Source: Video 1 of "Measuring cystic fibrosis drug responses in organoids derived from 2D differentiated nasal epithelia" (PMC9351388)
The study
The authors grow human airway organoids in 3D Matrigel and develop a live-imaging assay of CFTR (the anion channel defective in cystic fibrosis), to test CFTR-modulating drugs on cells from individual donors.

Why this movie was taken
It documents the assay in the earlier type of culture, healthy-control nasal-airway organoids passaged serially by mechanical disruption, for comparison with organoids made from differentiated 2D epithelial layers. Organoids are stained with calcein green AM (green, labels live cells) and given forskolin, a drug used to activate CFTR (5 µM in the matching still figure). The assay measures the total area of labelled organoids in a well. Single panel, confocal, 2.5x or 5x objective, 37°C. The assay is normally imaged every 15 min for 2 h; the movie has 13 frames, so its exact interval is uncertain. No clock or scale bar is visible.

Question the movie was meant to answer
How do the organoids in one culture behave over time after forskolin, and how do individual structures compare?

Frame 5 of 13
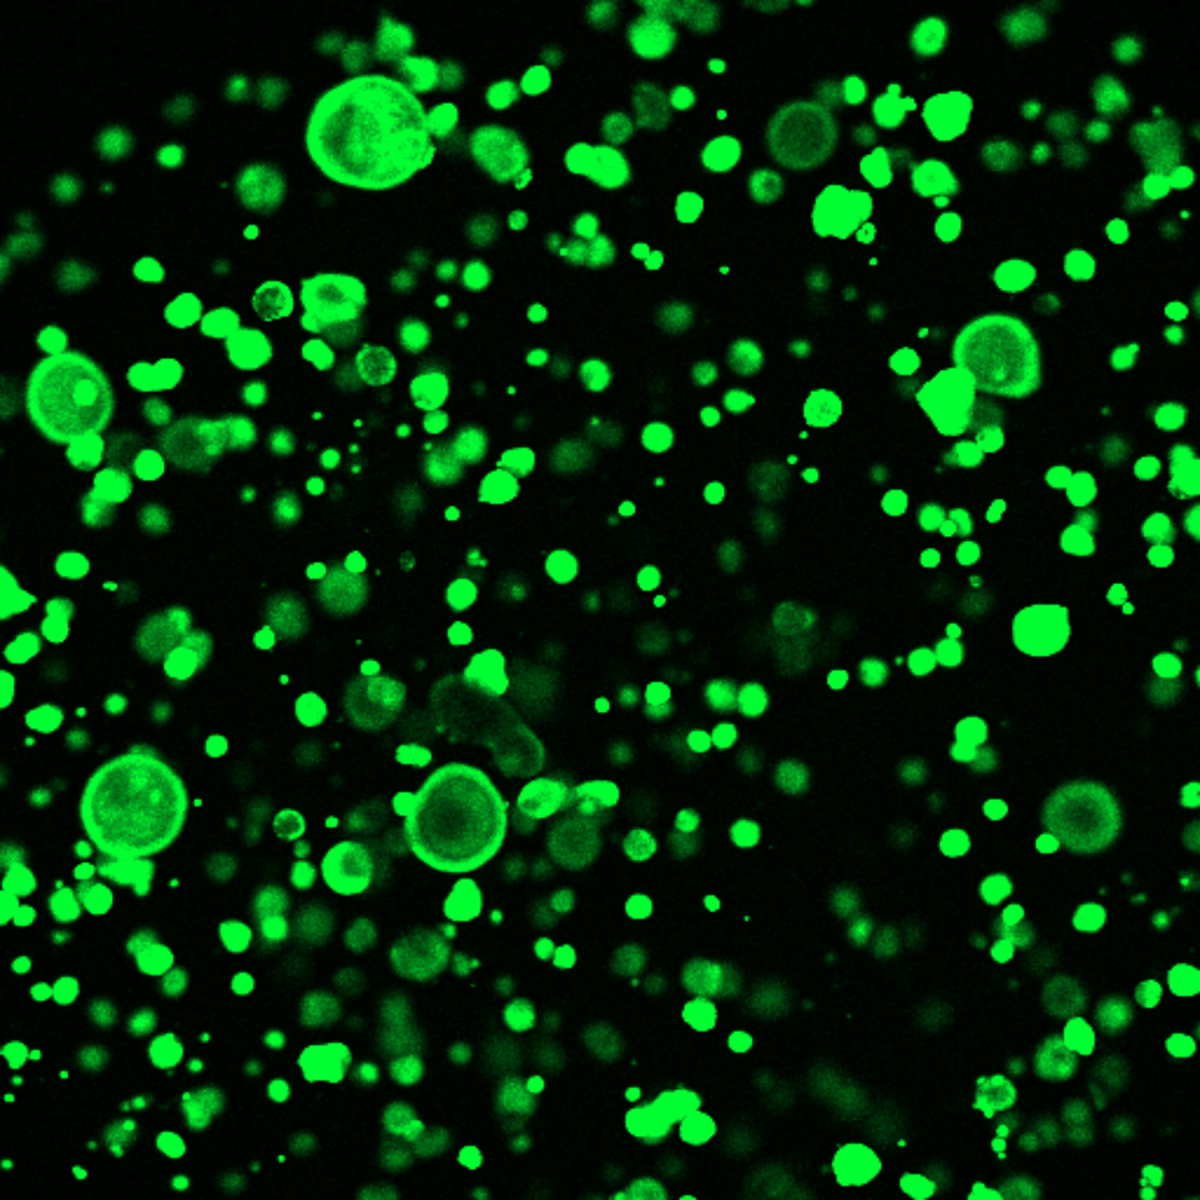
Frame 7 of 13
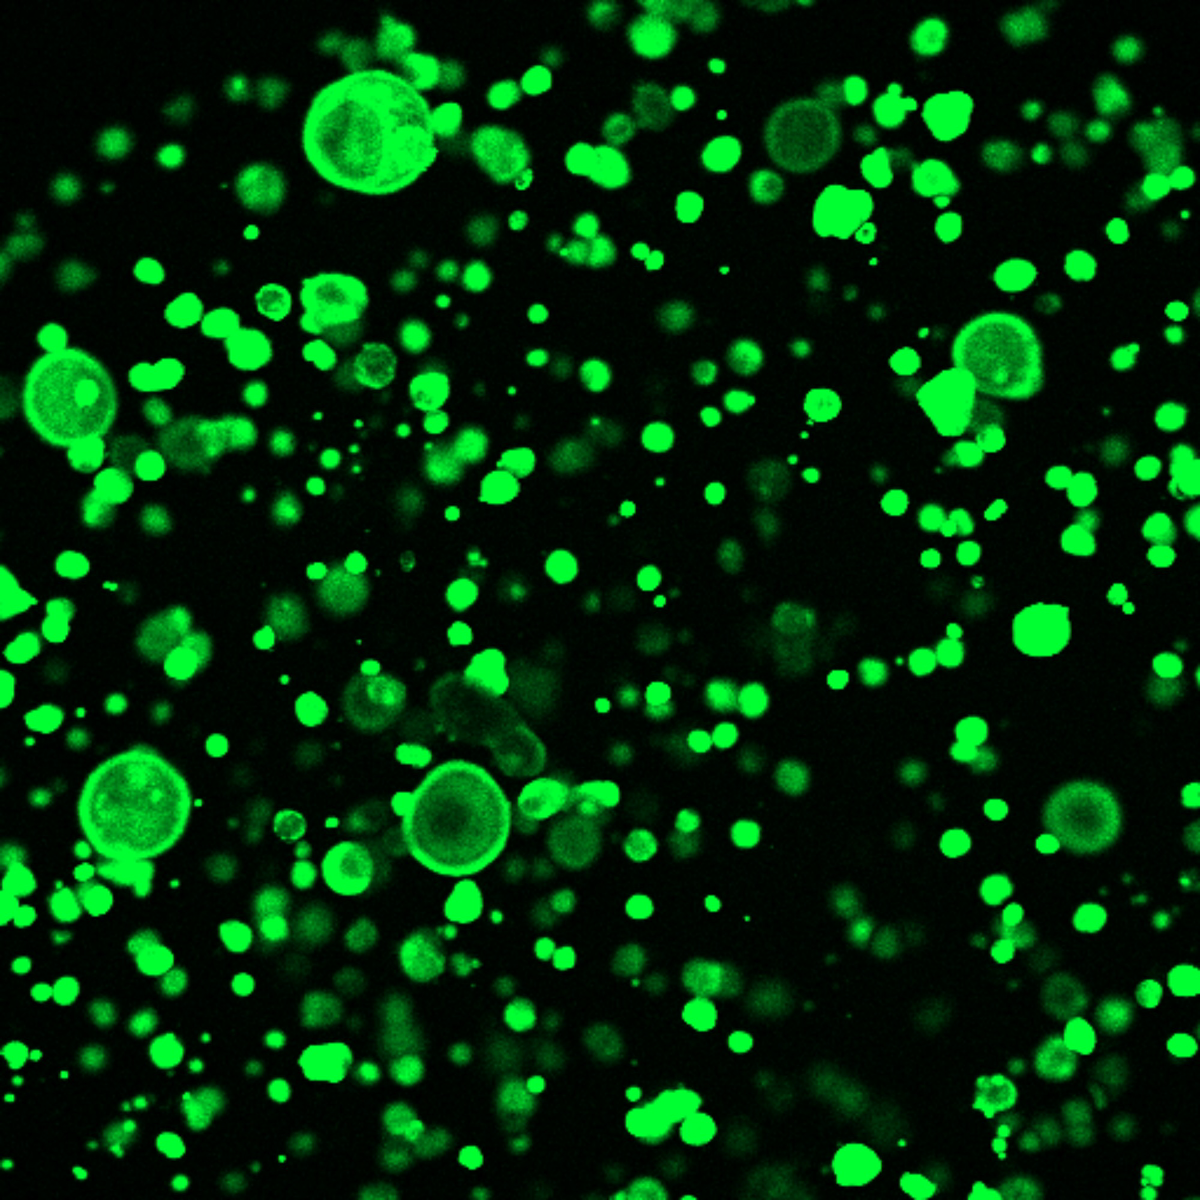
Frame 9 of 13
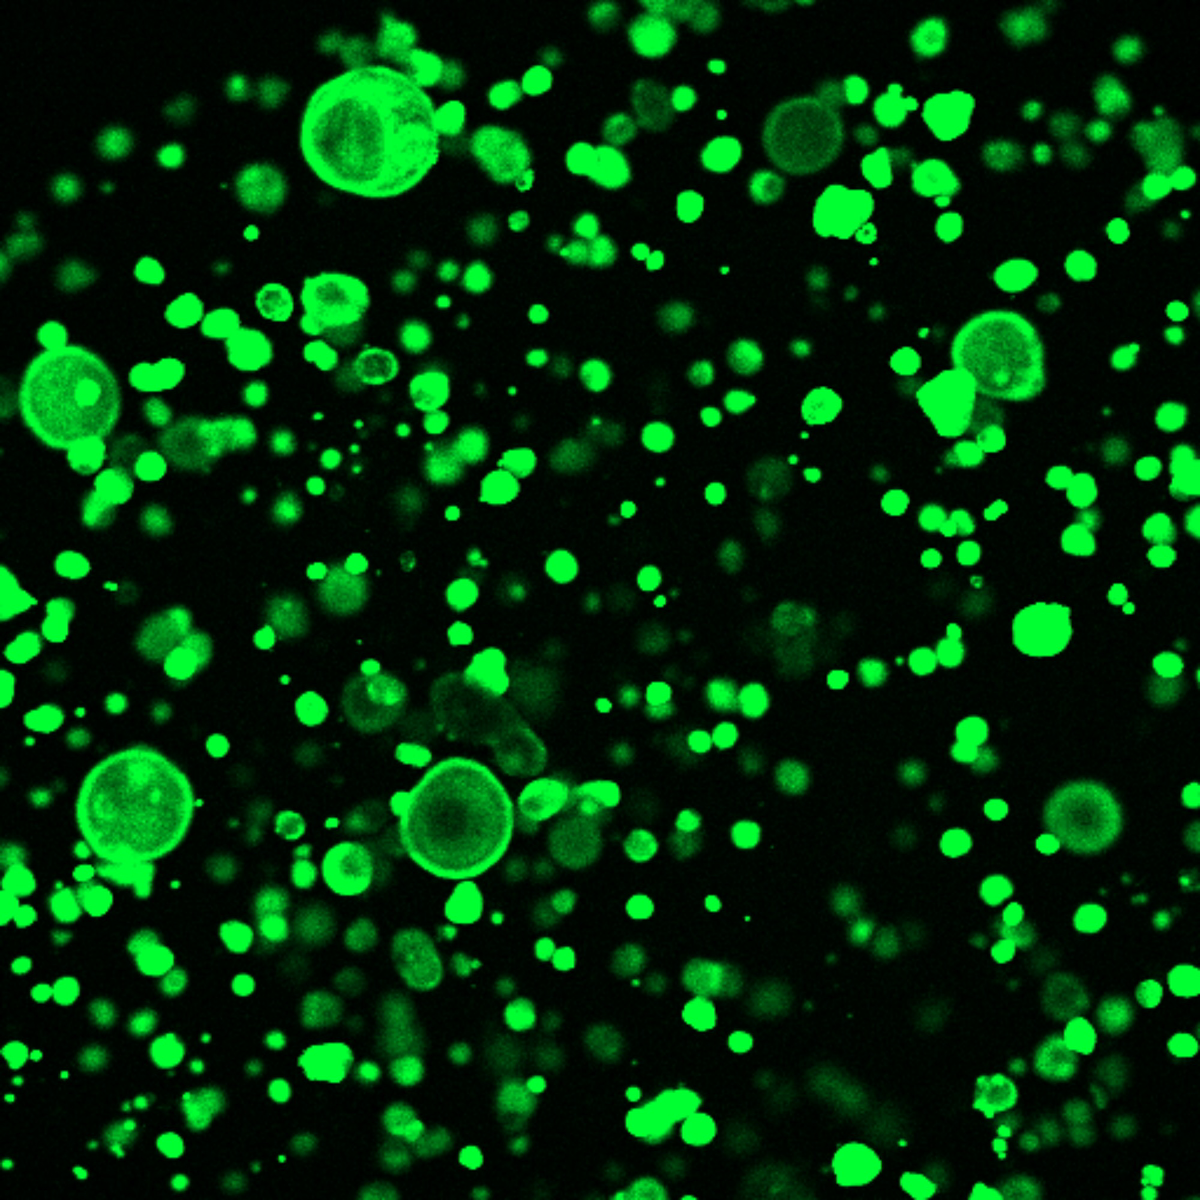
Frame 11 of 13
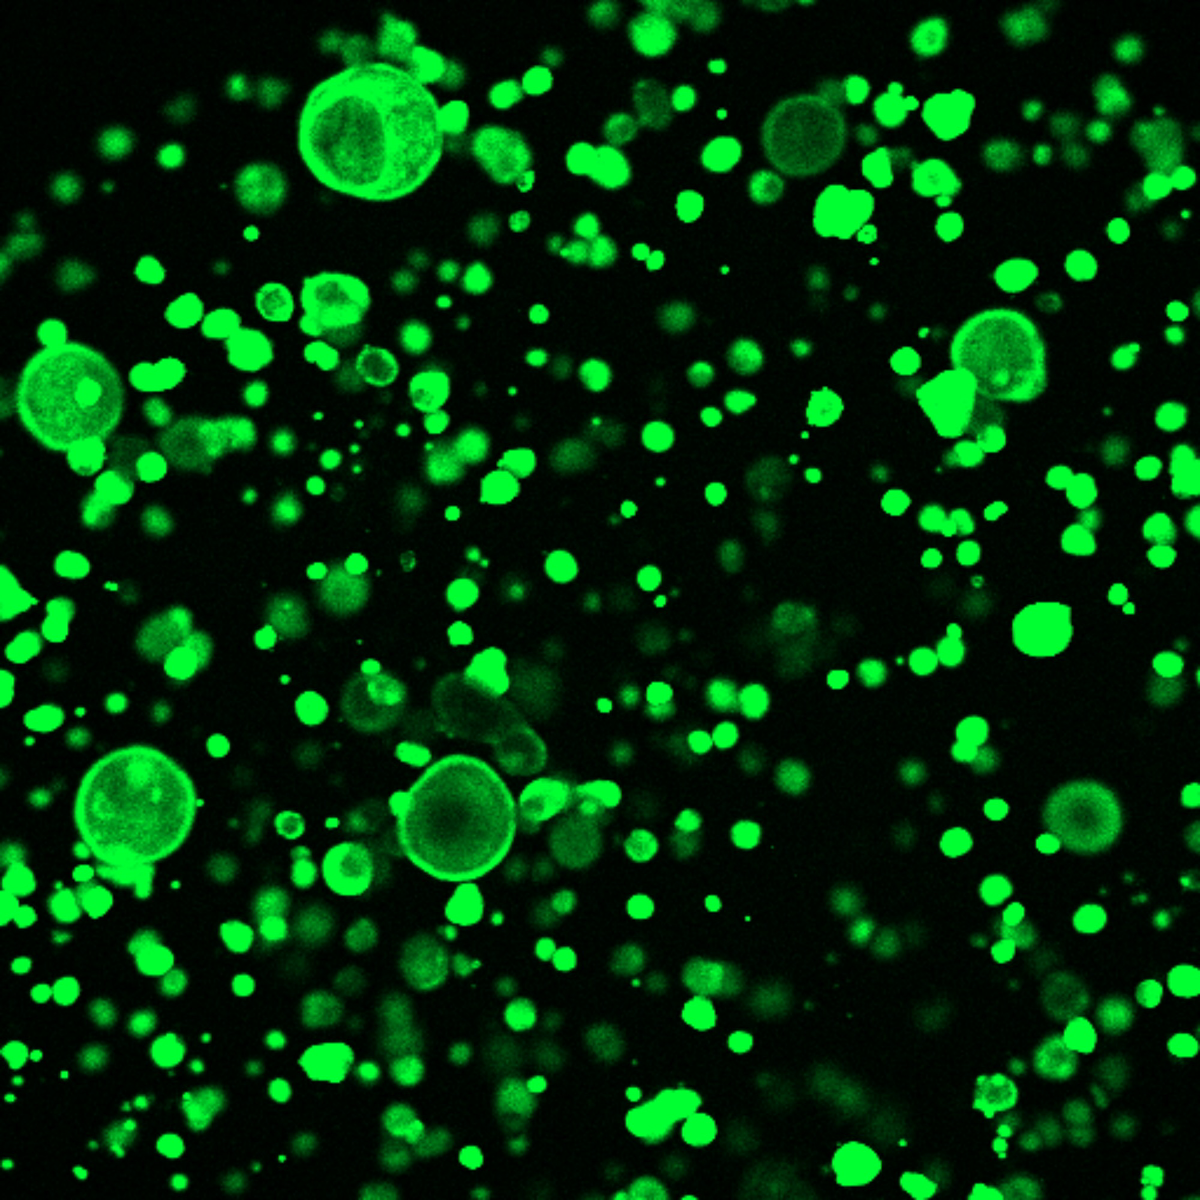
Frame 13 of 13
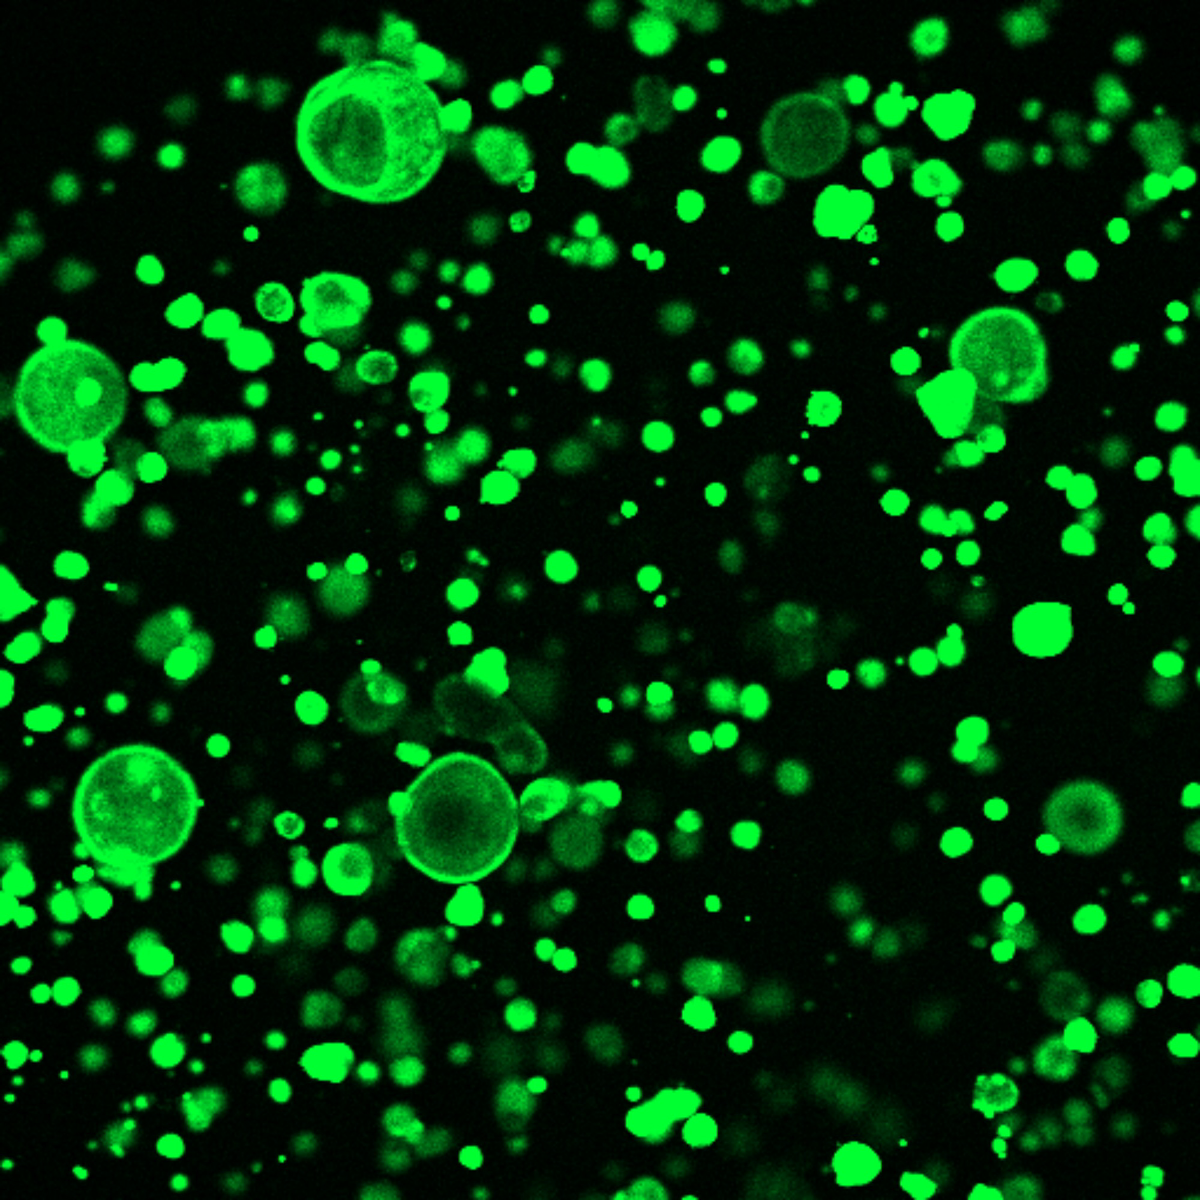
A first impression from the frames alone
A small ring loses size in one interval, brightens, then slowly widens again. Seen: the ring shrinks by roughly 10% in diameter between frames 5 and 6 while wall and interior brighten, then widens gradually. The large swelling cysts show no such drop. Established: fluid-filled epithelial spheroids such as Hydra can rupture, deflate and reseal. Inference: a brief leak released fluid, the relaxed wall thickened, and secretion refilled it. Such events would make an actively secreting organoid look weak at an endpoint.

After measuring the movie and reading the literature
Small airway organoid shrinks suddenly, then regrows
In a drug-stimulated airway-organoid culture, one small hollow organoid about 80 µm wide suddenly lost about a tenth of its diameter and then regained it; 3 of the 9 small hollow structures that could be tracked swelled and then shrank, but whether fluid leaked out was not tested.

What could not be tested comes first: this movie has one plane, no dye outside the organoids and no control without forskolin. It can show a size change; it cannot show a leak.

The size change is real. The upper ring holds 41-43 px for five frames, falls 10.9% in one interval, then regrows without reversal to 41.7 px. Segmentation agrees: area falls 19% and returns. Step noise over 51 round objects is 0.76%, and stage drift was 0.2 px.

An automatic search gives the denominator. Of 12 hollow structures tracked throughout Video 1, 3 show a step beyond -7%: 3 of 9 small ones, 0 of 3 large ones. The three have the darkest centres of the nine. They swell first and drop at different times, so a field-wide fault is unlikely. Only one, the upper ring, regrows fully. The third stays small, and the lower one turns elliptical and may be tumbling. A further small ring grew by half with no drop, so the behaviour is not general to small organoids, and 0 of 3 large ones is too few to show a size effect.

The best explanation for the upper ring is loss of lumen fluid with elastic recoil, then renewed secretion. Both axes shrink and the edge stays sharp. Several measurements cut the other way. Texture match dropped from about 0.92 to 0.77 at the event and the ring turned about 27° in the next interval; total signal fell 6% against a rising trend; the brightening had begun earlier. Turning, a small z shift, contraction and absorption therefore stay open, and I put fluid loss at about 60%.

Video 2, the evenly differentiated culture, showed no visible collapse, but the outline fit failed on most of its thin bright-to-dim walls, so it is weak as a control.

The paper does not report the event. Fig S1C shows three stills of this field; Figs 1 and S2 show smooth well averages for the other culture type. The authors told reviewers they could not quantify individual organoids, and their caption says only a few large ones swell. Here the three small rings also gain roughly 5-20% in diameter before dropping.

The kind of event is known: pancreas-derived organoids inflate, suddenly collapse and expand again, mostly when small, with rupture as the modelled cause. What remains new is the setting: three nasal airway organoids in one forskolin movie. These rings add little to the well's total area (inference), so the effect on the assay is probably small. A z-stack with outside dye, with and without forskolin, would decide.

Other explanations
1. Tumbling of a non-spherical cyst (about 20% for the upper ring; about even for the lower, which becomes elliptical and changes orientation). For: single plane; texture changes at frames 5-8. Against: section was nearly round before (42.9 x 41.2 px) and both axes shrink; texture still matches 0.82 after a 9° in-plane turn at the drop. The third ring's match at its drop (0.78-0.83) equals its usual range, which favours true shrinkage there.
2. Movement in z or focus (about 8%). For: no z data; total signal fell 6%. Against: neighbours unchanged, drift 0.2 px, edge slope unchanged, core brighter.
3. Contraction, or fluid absorption without a breach (about 10%). Cannot be excluded at this frame rate.
4. Apical-out organoid, which the authors say shrinks after forskolin. Against: these rings swell first and the upper regrows. Unlikely (about 2%).
5. Dye loading or threshold effect (under 2%). Field brightness rises throughout, which would enlarge outlines.

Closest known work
Nearest, opened: PMC7903752 (keyword passages). Pancreas and cholangiocarcinoma organoids inflate, 'suddenly collapse' and expand again; these size oscillations are frequent below 400 µm and rarer above, modelled as osmotic influx, rupture, outflow and deflation. Same: trace shape, small-size bias, proposed mechanism. Left as new: human nasal airway organoids, within a 13-frame forskolin assay, partial drops, 3 structures in one movie. It cites Ruiz-Herrero 2017 (hydraulically gated oscillations), not opened.
Abstract only: PMC8664257 (Hydra inflation-deflation); PMC12807866 (permeability and lumen pressure).
Opened, no relevant match: PMC10511861 (same assay's protocol), PMC7349680 (nasal organoids), PMC10937908 (single-organoid segmentation; only dye leakage), PMC9171199 (gallbladder organoids; only 'leaky epithelium').

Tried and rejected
Many automated area drops were touching objects merging or splitting, judged by area jumps and low solidity. The sawtooth at x822, y408 looks like a solid colony changing shape. A cyst near x420, y970 changes outline and texture every frame, consistent with tumbling; not counted, and it shows tumbling does occur in this well. Failed fits: lower ring with a wrong seed; upper ring, and third ring merged with a neighbour; centre cyst late and top-right ring in a check (the latter tracked). The first automatic count returned its picture but no table; a check repeats it with a looser hollow cut-off (0.80 rather than 0.72). In Video 2, steps near -51% in a check are fit failures: they repeat at one fixed value, and the cysts remain visible in a check. The -8.6% step at x948, y741 is a bad fit; the structure grows, although its dim upper lobe looks slightly smaller at the last frame. The -9.5% step at x676, y1053 shows no collapse and coincides with fading signal. My earlier idea that small rings in general are the leaky class is dropped.

